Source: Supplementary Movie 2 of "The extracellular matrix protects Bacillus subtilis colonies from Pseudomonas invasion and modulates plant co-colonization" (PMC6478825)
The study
The authors grow colonies of two plant-associated bacteria, Bacillus subtilis 3610 and Pseudomonas chlororaphis PCL1606, side by side on LB agar and on melon leaves and seeds, and test what the Bacillus extracellular matrix and other factors do in their interaction.

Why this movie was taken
It shows PCL1606 with the B. subtilis triple mutant eps, tasA, bslA ("Δmatrix"); Supplementary Movie 1 shows wild-type 3610. PCL1606 constitutively expresses DsRed (red); Δmatrix expresses CFP (its display colour is not stated). Spots were placed about 0.5 cm apart on thin agar at 30 °C and imaged from below by confocal z-stacks; the movie appears to be a single-panel 3D rendering on grey. The agar surface sinks about 250 µm per 24 h. Images were taken every 30 min; the supplement says 72 h, but 113 frames at that interval would be about 56 h, so timing is unsure. No clock is visible in the frames seen; the white scale bar is unlabelled (100 µm in the related figure).

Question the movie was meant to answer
How do the two colonies grow, and what happens where they come close to each other?

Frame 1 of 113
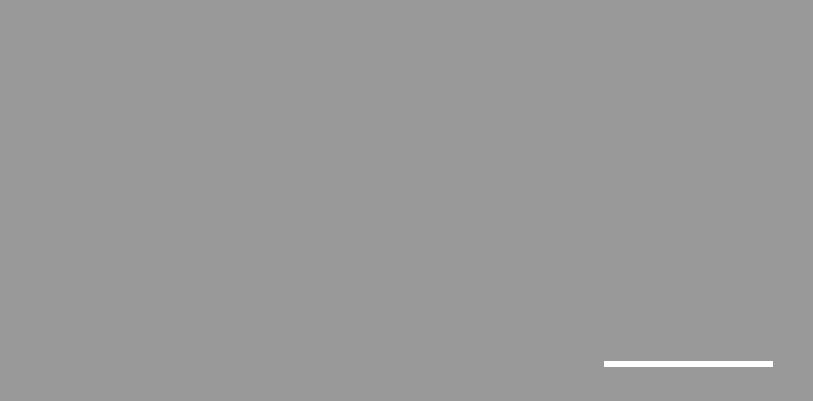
Two plant-associated bacteria have been spotted about half a centimetre apart on LB agar, and each should feed, divide and push its colony edge outward into the gap. Pseudomonas chlororaphis PCL1606, a motile Gram-negative rod that makes diffusible antimicrobials, carries constitutive DsRed, so its signal reports where its cells are and roughly how densely they are packed. Its neighbour is a Bacillus subtilis mutant marked with CFP. Wild-type Bacillus normally encases its colony in an extracellular matrix of exopolysaccharide (eps), TasA amyloid fibres and a BslA hydrophobic surface coat, which binds cells together and helps the colony spread. This strain lacks all three, so the experiment asks whether a Bacillus colony without that matrix can hold its border when Pseudomonas arrives.

At the start neither population is detectable here: no DsRed or CFP signal rises above the background. If the bar is 100 µm, the field spans only about half a millimetre, so it probably covers a stretch of the gap that neither colony has yet reached. The empty field therefore doesn't mean the inocula are dead; sparse or dim cells could also escape detection. Nutrients and secreted molecules may already be diffusing across this agar, but neither is labelled.

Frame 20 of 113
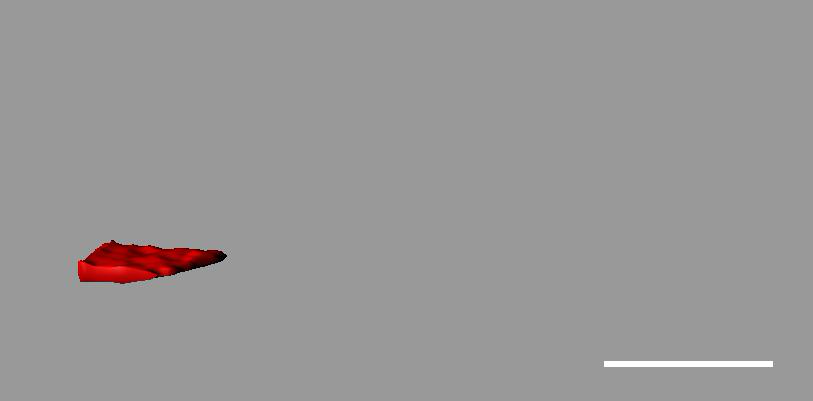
Pseudomonas has reached the imaged stretch of the gap first. A dense sheet of DsRed-carrying cells now enters from one side, while no CFP-marked Bacillus is detectable. The sheet is thickest on the side presumably nearest its inoculum and thins to a narrow front pointing into the open agar. That fits an expanding colony: cells at the rim reach fresh nutrients first, while division behind them pushes the edge outward and piles cells into layers. Some surface motility could also help, but individual cells are not resolved. The flat rear face is probably where the imaged volume ends, so most of the colony lies outside it.

DsRed first becomes detectable about 8.5 h after the first frame at the stated interval, already as a strip some 50 µm long if the bar is 100 µm, so a thin layer probably arrived earlier and only then became dense enough to render. In the next hour the front gains about 35 µm, to roughly 85–90 µm. The first frame may itself have been taken some hours after spotting, so these are not ages of the colonies. The Δmatrix colony may be expanding more slowly, but it could equally be growing outside the field; nothing yet shows inhibition or contact.

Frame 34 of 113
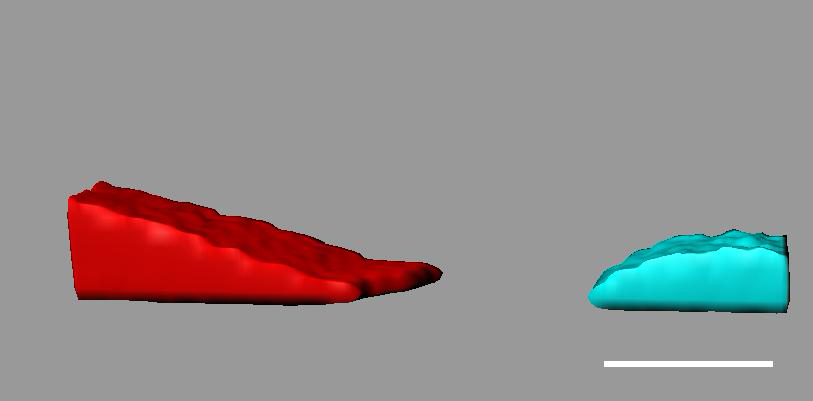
The Δmatrix colony was growing outside the field after all: CFP-marked Bacillus enters opposite Pseudomonas half an hour after the last note, and the two populations now close on each other. Bacillus without exopolysaccharide, TasA and BslA can therefore still grow and spread, probably by cell division pushing the rim outward.

If the bar is 100 µm and the stated interval holds, Pseudomonas has advanced about 130 µm in 7 h, unevenly. Over the whole time both are visible the two fronts cover similar ground, about 110–120 µm each: Bacillus comes in at more than 20 µm/h and then slows to about 11 µm/h, while Pseudomonas over the last 4 h moves at nearly 20 µm/h. The Pseudomonas layer behind that front thickens about fivefold, so its cells are piling up as well as spreading, while Bacillus reaches nearly its full height within about an hour and a half of entering, with a steep, rounded rim, and then mostly extends sideways.

Only about 85 µm of open agar remains. Both fronts still advance, so any secreted antimicrobials or nutrient depletion have not stopped either colony at this distance. The slowing of Bacillus could be a weak inhibition or simply uneven growth, and whether it can hold its border is still untested.

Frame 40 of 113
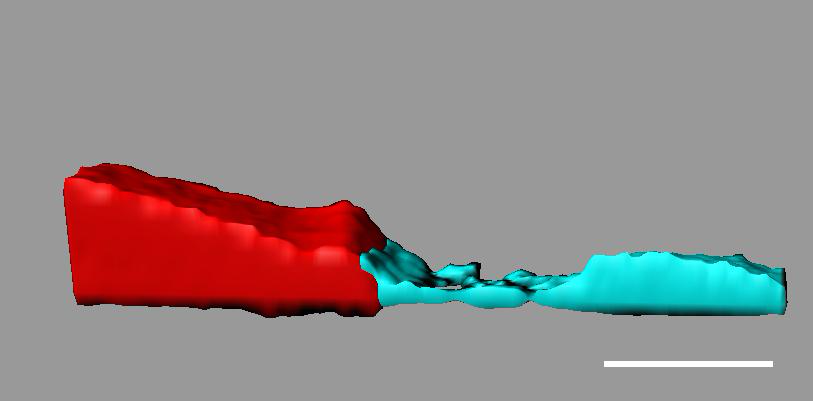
The two colonies now touch, about an hour to an hour and a half after the last note, and Bacillus, not Pseudomonas, closes most of the gap. CFP-marked cells cross the remaining agar within about an hour at the stated interval, with one half-hour step of about 40 µm, far faster than their earlier advance. That speed alone does not rule out growth: in another study, growing chains of single Bacillus matrix mutants crossed agar at about 0.7–2.5 µm per minute [PMC9486643]. Swimming or flow in a liquid film shared with Pseudomonas would also explain it, and cells without matrix probably flow easily because little binds them together. Ordinary sliding is less likely, because in other work it needs exopolysaccharide, TasA and BslA as well as surfactin [PMC5374384].

After contact, the Pseudomonas tip draws back, by up to roughly 50 µm if the bar is 100 µm, and its tapered edge becomes a steep wall as the layer behind thickens. Its cells may be pushed back and heaped up, though loss of DsRed signal at the tip could contribute. Bacillus holds the boundary but thins behind it into a ragged, briefly broken bridge. Cells redistributing or dying could both explain that; CFP alone cannot separate them. Pseudomonas has not invaded Bacillus yet.

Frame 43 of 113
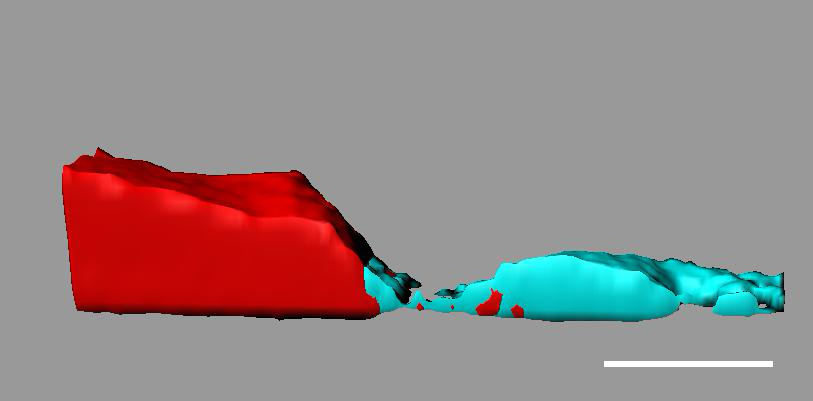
Pseudomonas signal now appears inside the Bacillus population without the main border moving. A small DsRed patch shows at the base of the Bacillus mound, roughly 105 µm ahead of the front if the bar is 100 µm, enlarges within half an hour, and is joined by a second patch and specks in the bridge. That is too far for division alone to have carried cells from the border. Motile cells may have slipped through the wet, loosely bound Bacillus layer, perhaps along the agar, then accumulated; cells already mixed in thinly, or a link hidden behind the visible face, are possible.

Over the next hour the largest patch moves to about 65 µm from the front, and the Bacillus mound's near shoulder shifts about 50 µm toward Pseudomonas over the same interval. The patch is therefore probably carried with the mound rather than advancing by itself, while the mound's far side thins to ragged remnants. That favours cells flowing or migrating as a mass, as expected without matrix to bind them, although local death could add to the thinning. The bridge dwindles nearly to a break. Pseudomonas keeps thickening behind its nearly stationary border, so Bacillus is not visibly stopping its growth.

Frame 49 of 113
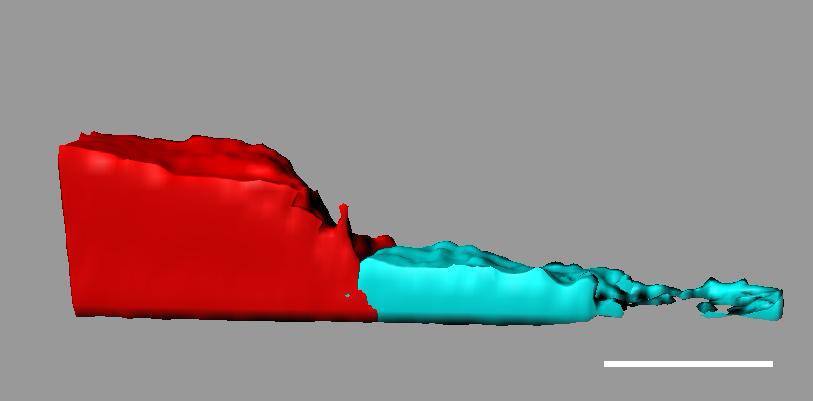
Bacillus now surges into the border and reverses the apparent invasion. Over about 3 h at the stated interval, its near edge shifts some 80 µm toward Pseudomonas if the bar is 100 µm, while its far side retreats and frays. The bridge first breaks completely, then fills again within half an hour. The mound keeps its bulk, so cells moving as a loose mass explain this better than local death, though some death remains possible.

The DsRed patches travel with that mass, join into a column and merge with the main Pseudomonas colony. This briefly extends the Pseudomonas base, then the boundary returns to about where it began, so the patches leave no lasting foothold inside Bacillus. They first showed almost 50 µm beyond the furthest point the Pseudomonas tip had visibly reached, so they were probably not just cells stranded when that tip withdrew.

Pseudomonas encloses a small CFP pocket that almost vanishes within an hour, through squeezing out, dilution or lysis. It also laps slightly over the Bacillus shoulder and keeps thickening, so the two now press together along a steep, unmixed contact, with neither clearly winning.

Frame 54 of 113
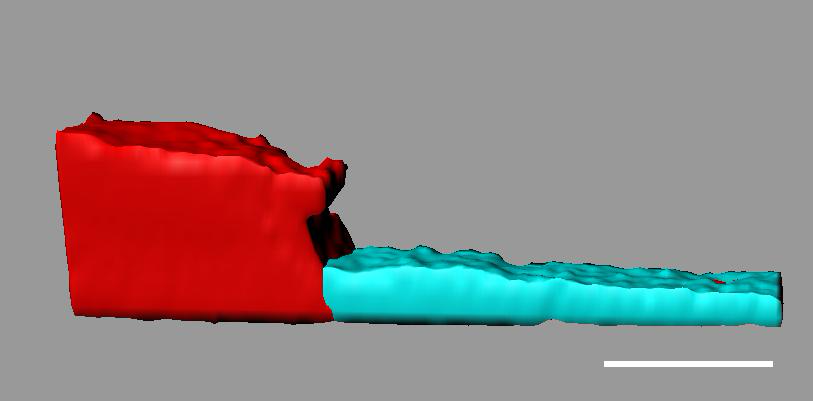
Bacillus rebuilds its trailing side and gains a little ground at the border. Its far-side remnants first break apart, then within about half an hour at the stated interval a continuous CFP-marked layer spans the stretch, and it later evens out. Division could not fill it that fast. The mound beside Pseudomonas keeps most of its thickness, so cells probably flow in from the Bacillus colony outside the field, although dim cells regaining detectable CFP could contribute. This weakens local death as the reason for the earlier thinning: the unbound population seems to drain and refill.

The lower contact moves some 20–25 µm into Pseudomonas if the bar is 100 µm, then nearly stops. Pseudomonas, blocked or pushed back at its base, keeps thickening, and its upper edge bulges into an overhanging lobe above the Bacillus shoulder. Pseudomonas is now nearly three times as tall at the contact, so it may be poised to spread over the top. A tiny DsRed spot shows on the far Bacillus surface only in the last frame; it could be the first settlers there or noise, and one frame cannot tell.

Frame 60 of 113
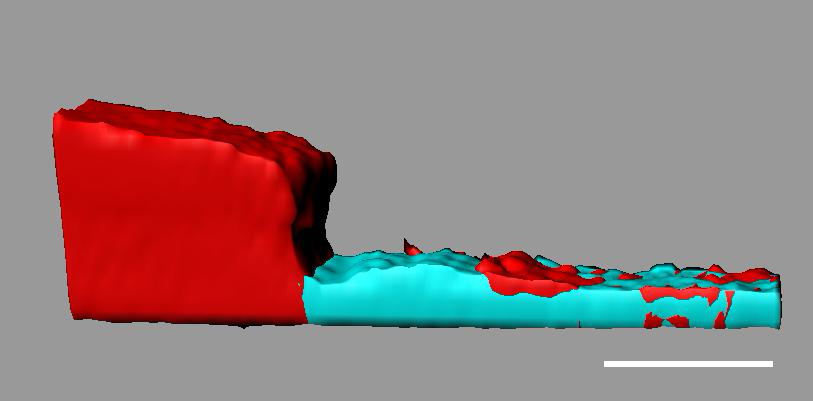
Pseudomonas now establishes itself on and within the Bacillus layer by skipping the border. Several DsRed patches appear together within half an hour on the thin far side, the nearest roughly 160 µm from the contact if the bar is 100 µm, where a tiny spot had just shown on the surface. Over 3 h at the stated interval they multiply and merge, and the nearest reaches within about 100 µm of the border, with a brief speck closer still. Small patches near the agar show early, fade, and show again at the end.

The patches spread toward the main Pseudomonas colony, with clear Bacillus between, so the overhanging lobe is not their visible source. Motile cells probably travelled over the wet surface or around outside the imaged slab, then settled and divided, and matrix-free Bacillus may offer little barrier. DsRed cells already mixed in and only now crossing the rendering threshold remain possible.

Meanwhile Bacillus pushes the main contact another 10–15 µm into Pseudomonas, whose wall smooths and thickens slightly. The Bacillus layer persists beneath most patches, so killing is not evident.

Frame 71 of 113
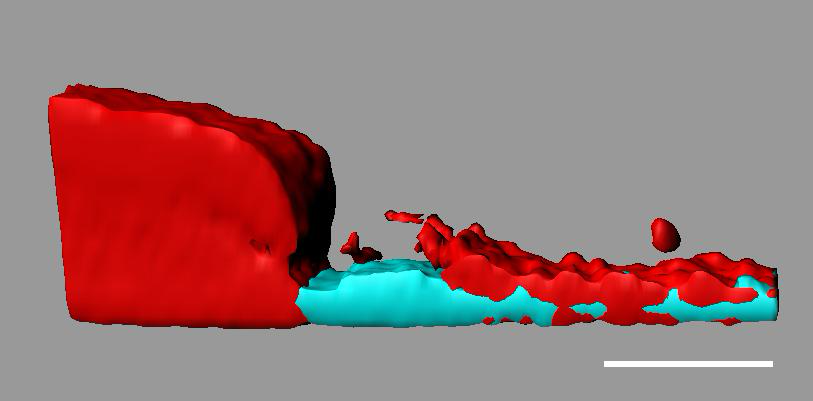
Pseudomonas is turning its scattered foothold into a second colony on top of Bacillus. Over about 5.5 h at the stated interval, the DsRed patches first fuse into a nearly continuous cover on the far side and heap up. Growth fed by fresh settlers probably builds the cover. DsRed also shows near the agar in flashes throughout: basal spots and thin stripes come and go within half an hour, disappear for about an hour, and return more broadly in the last hour, when the cover reaches down in several places. Motile cells may sink between unbound Bacillus cells, but signal near the rendering threshold would flicker in the same way.

The CFP layer, continuous beneath the cover an hour earlier, is now interrupted. Displacement, mixing or killing could each do this, and because the earlier basal patches faded, lasting replacement is unproven.

The cover's edge creeps about 30 µm toward the main Pseudomonas colony, if the bar is 100 µm, mostly in the first 2 h, while that colony's border stays put. Bacillus between them keeps its thickness. DsRed clumps seem to hover above it; they probably rest on cells too dim to render, or in surface liquid, so Bacillus may be thicker than it looks.

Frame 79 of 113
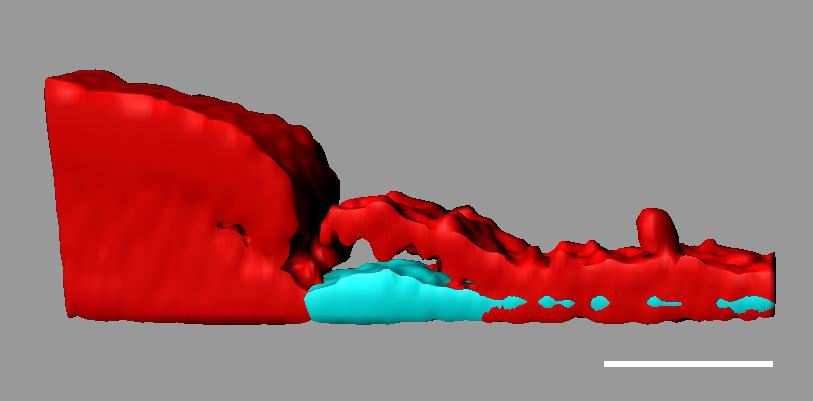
Pseudomonas now extends a roof over the remaining Bacillus mound, nearly linking its satellite cover with the main colony. Over 4 h at the stated interval, the hovering DsRed clumps grow and fuse with the cover, whose near edge gains roughly 60 µm if the bar is 100 µm and ends about 10 µm short of the main colony's wall at the visible face; it may already touch farther back. Because scattered clumps thicken and join, settlement ahead of the edge followed by division explains this better than creeping growth alone. The unlabelled space beneath the arch probably holds surface liquid or dim cells.

Beneath the far cover, the break in the CFP layer largely closes within half an hour, and basal DsRed comes and goes too quickly to prove invasion along the agar. The layer then thins, and in the last half hour it breaks into a row of islands as DsRed thickens. Loss of Bacillus there looks real, though killing, displacement and signal masking remain possible.

The mound beside the main colony keeps its bulk, and the main border barely moves. Pseudomonas thus bypasses the border rather than breaking it.

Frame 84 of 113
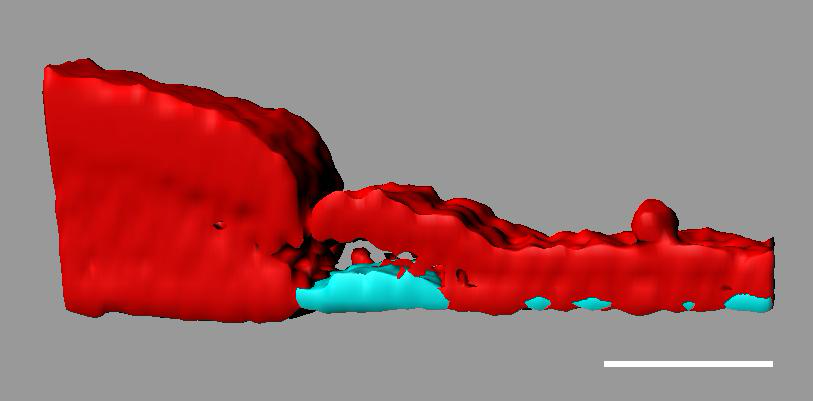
Pseudomonas consolidates its roof and begins to settle on the Bacillus mound beneath it. Over 2.5 h at the stated interval, the DsRed arch becomes thicker and smoother, and its tip leans to within a narrow slit, a few micrometres if the bar is 100 µm, of the main colony's wall. Division among cells already in the arch probably fills it in. Specks of DsRed on the mound recur and grow into lumps, suggesting that cells drop or swim down through the space below.

The mound loses its tapering far flank within the first hour, most of it in a single half hour: its base shortens from about 130 to 90 µm, and DsRed then stands from cover to agar there. Displacement or killing could explain this; so sudden a change is too fast for division to have filled the space. Farther out, CFP islands first enlarge and then shrink without a steady decline, so some Bacillus probably persists. The mound's core survives but is about a fifth lower, and the main border hardly moves.

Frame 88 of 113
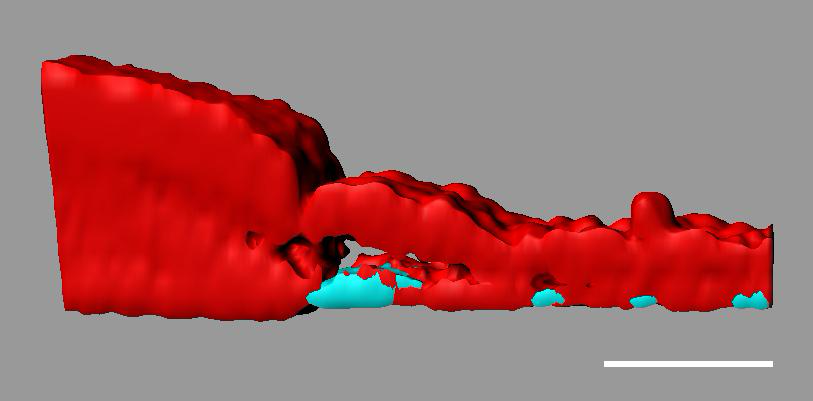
Pseudomonas now takes over the far flank of the last large Bacillus mound. Over 2 h at the stated interval, the mound's base shrinks from about 90 to 50 µm, if the bar is 100 µm. The loss is uneven: the flank pulls back, briefly sends a low CFP tongue outward again, then is split by a DsRed-filled cleft and disappears within the last half hour. Division alone is too slow for so sudden a replacement. Pseudomonas cells probably work in from above and the side while unbound Bacillus cells disperse, though lysis or dilution below the rendering threshold could contribute.

The DsRed lumps on the mound join into a patchy crust, and the arch now closes the slit to the main colony, so the roof is linked at the visible face. The old border moves only a few micrometres, within its usual fluctuation. Farther out, CFP islands keep vanishing and reappearing elsewhere, which suggests a shifting, sparse Bacillus remnant rather than complete eradication.

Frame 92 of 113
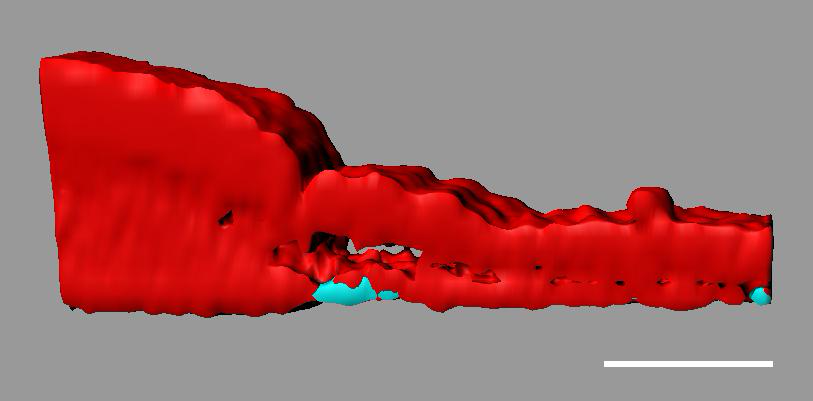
Pseudomonas is closing in on the last Bacillus refuge from above and the far side. Over 2 h at the stated interval, the CFP mound first spreads outward again, from about 47 to 74 µm at its base if the bar is 100 µm and a thin basal tongue is counted, so the loss of its flank was not final. In the next hour its base shrinks to about 38 µm and it thins. DsRed lumps on top merge into a fuller crust, while the old border mostly stays put. The brief rebound fits unbound cells still shifting. The later loss of both width and height, without Bacillus visibly reappearing elsewhere, makes killing or lysis more plausible, though dispersal, dilution or masking by DsRed could contribute.

Farther out, the CFP islands dwindle until only one at the field's edge remains in the last two frames. A basal DsRed layer persists where they sat, separated from the cover by a seam of small gaps, which may hold liquid or dim Bacillus. The covered stretch as a whole stands only about 3–5 µm taller, a steady slow rise, so Pseudomonas is both filling in below and still building upward.

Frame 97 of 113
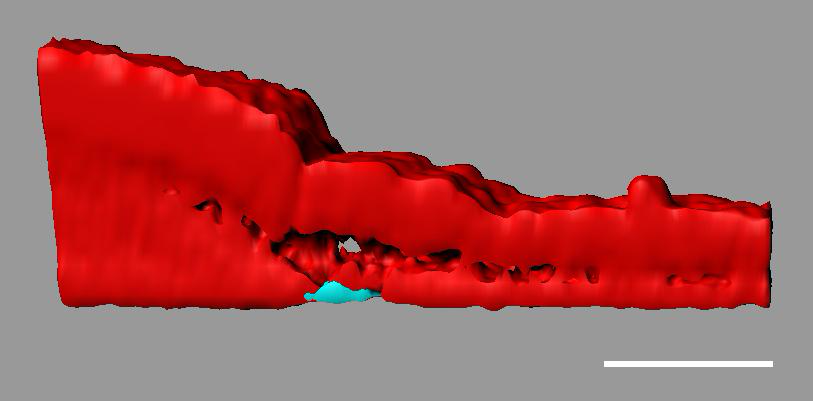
Pseudomonas has nearly covered the stretch, but Bacillus keeps a small, unstable refuge at the agar beside the old border. Over 2.5 h at the stated interval, the CFP mound first regrows from about 37 to 55 µm wide, if the bar is 100 µm, then abruptly narrows to a column with basal fragments, and finally flattens into a lens about 45 µm wide and a third lower than at its peak. Swings within half an hour fit loose cells shifting, or signal crossing the rendering threshold, so I leaned too far toward killing last time; slow loss could still underlie them.

Farther out, small CFP islands return in new places, then none is visible in the last two frames. Given earlier returns, this isn't proof of eradication.

The DsRed-covered stretch gains about 8–10 µm in height while the main colony hardly thickens, so Pseudomonas now grows mainly over the ground Bacillus held. Weakly labelled gaps still separate cover from basal layer and now reach into the main colony's wall; trapped liquid or dim cells could explain them.

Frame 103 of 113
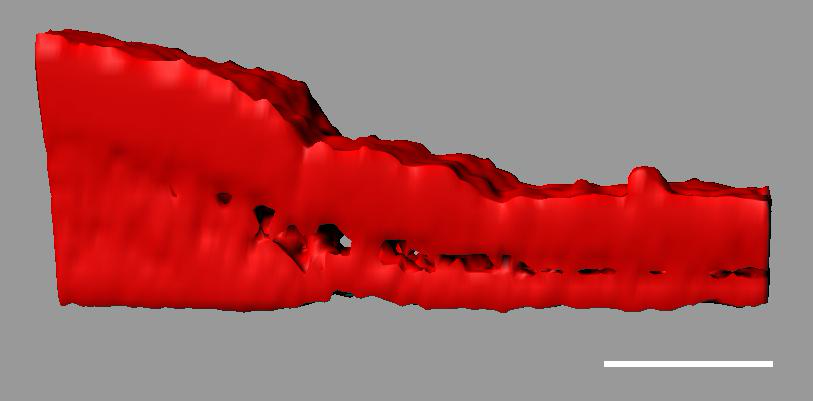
Pseudomonas buries the last Bacillus refuge, which drops below detection only at the very end. Over 3 h at the stated interval, the CFP lens swells slightly to about 53 µm wide if the bar is 100 µm, collapses within an hour to a 10 µm spot, then regrows to about 40 µm with a small fragment beside it. It vanishes within the final half hour. Growth cannot rebuild it that fast, so loose cells shifting or signal crossing the rendering threshold still fit best. The unlabelled notch left at the agar could hold liquid, debris or dim survivors, and others may lie behind the visible face, so killing is plausible but not shown.

Meanwhile DsRed closes over the lens and partly fills the hollow above it, leaving smaller pores and a persistent thin seam farther out. The cover and main colony each thicken by about 7–8 µm, so Pseudomonas is still building upward as well as filling in the space Bacillus held; over the cover that is more than a tenth of its height.

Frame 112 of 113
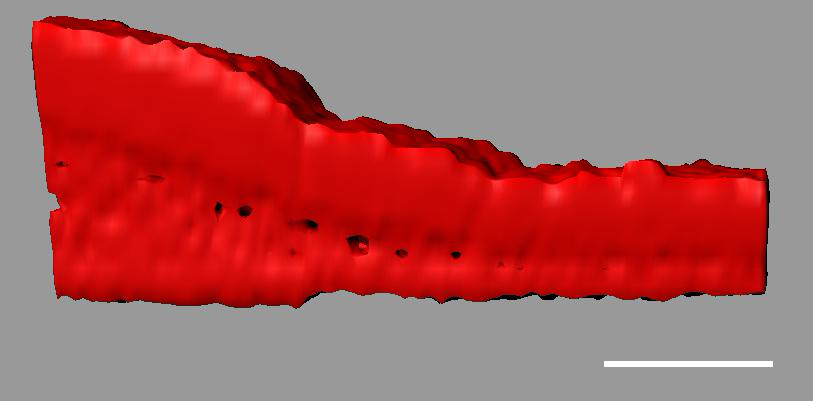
Pseudomonas now holds almost the whole stretch, but a last Bacillus remnant still flickers at the agar. Over 4.5 h at the stated interval, CFP returns in the same basal notch as a fleck, becomes a lens about 38 µm wide if the bar is 100 µm, and vanishes half an hour later. It comes back a second time as a trace and then a thinner lens of about 25 µm with a small fragment beside it, before none is visible in the last two frames. Regrowth cannot explain such swings. A few cells probably hover near the rendering threshold or the bottom of the imaged volume. Pseudomonas never fills the notch, so dim survivors, spores or debris may occupy it; the absence of CFP does not prove killing.

Pseudomonas thickens by about 5 µm in the main colony and 3–8 µm over the cover, a little more slowly than before, perhaps because nutrients or oxygen are running low. The internal gaps keep reshaping, then look smaller in the last frame, too short a time to say that cover and basal layer are joining. Without its matrix, Bacillus held the old border for hours but did not prevent being overgrown. In the paper's wild-type movie, Pseudomonas also laps over the Bacillus edge, but no satellite patches appear beyond the border and a continuous Bacillus layer remains more than 20 h after contact, so the missing matrix is a likely reason for the difference, though that is one movie of each.

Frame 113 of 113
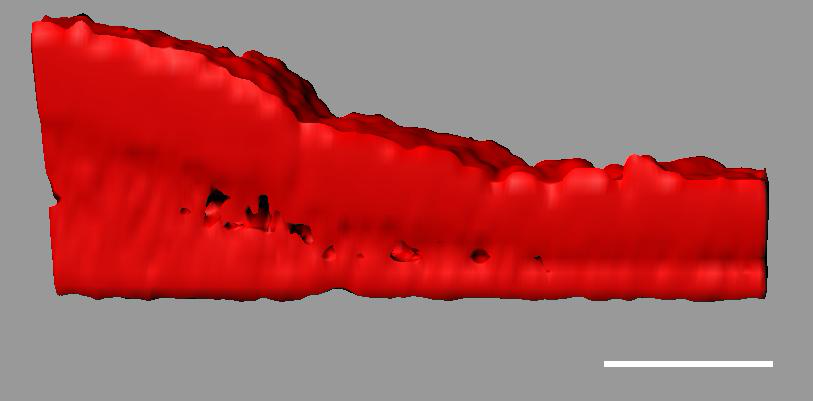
Pseudomonas keeps its hold on the whole imaged stretch in this last half hour, with little net change: its outer surface stays within a few micrometres of where it was, if the bar is 100 µm, and no CFP-marked Bacillus is detectable. The internal gaps reopen into irregular pores, some roughly 10–20 µm across, mainly within the main colony near the old border, so their brief shrinking did not mean that the cover and basal layer had joined. Shifting liquid, or cells whose DsRed hovers near the rendering threshold in the crowded interior, would explain such quick reversals better than growth or death.

The basal notch that held the last Bacillus is now narrower, so Pseudomonas may be settling into it, but one frame cannot separate that from flicker. Matrix-free Bacillus ends overgrown and undetectable here, yet whether it was killed, displaced or merely hidden remains unresolved.

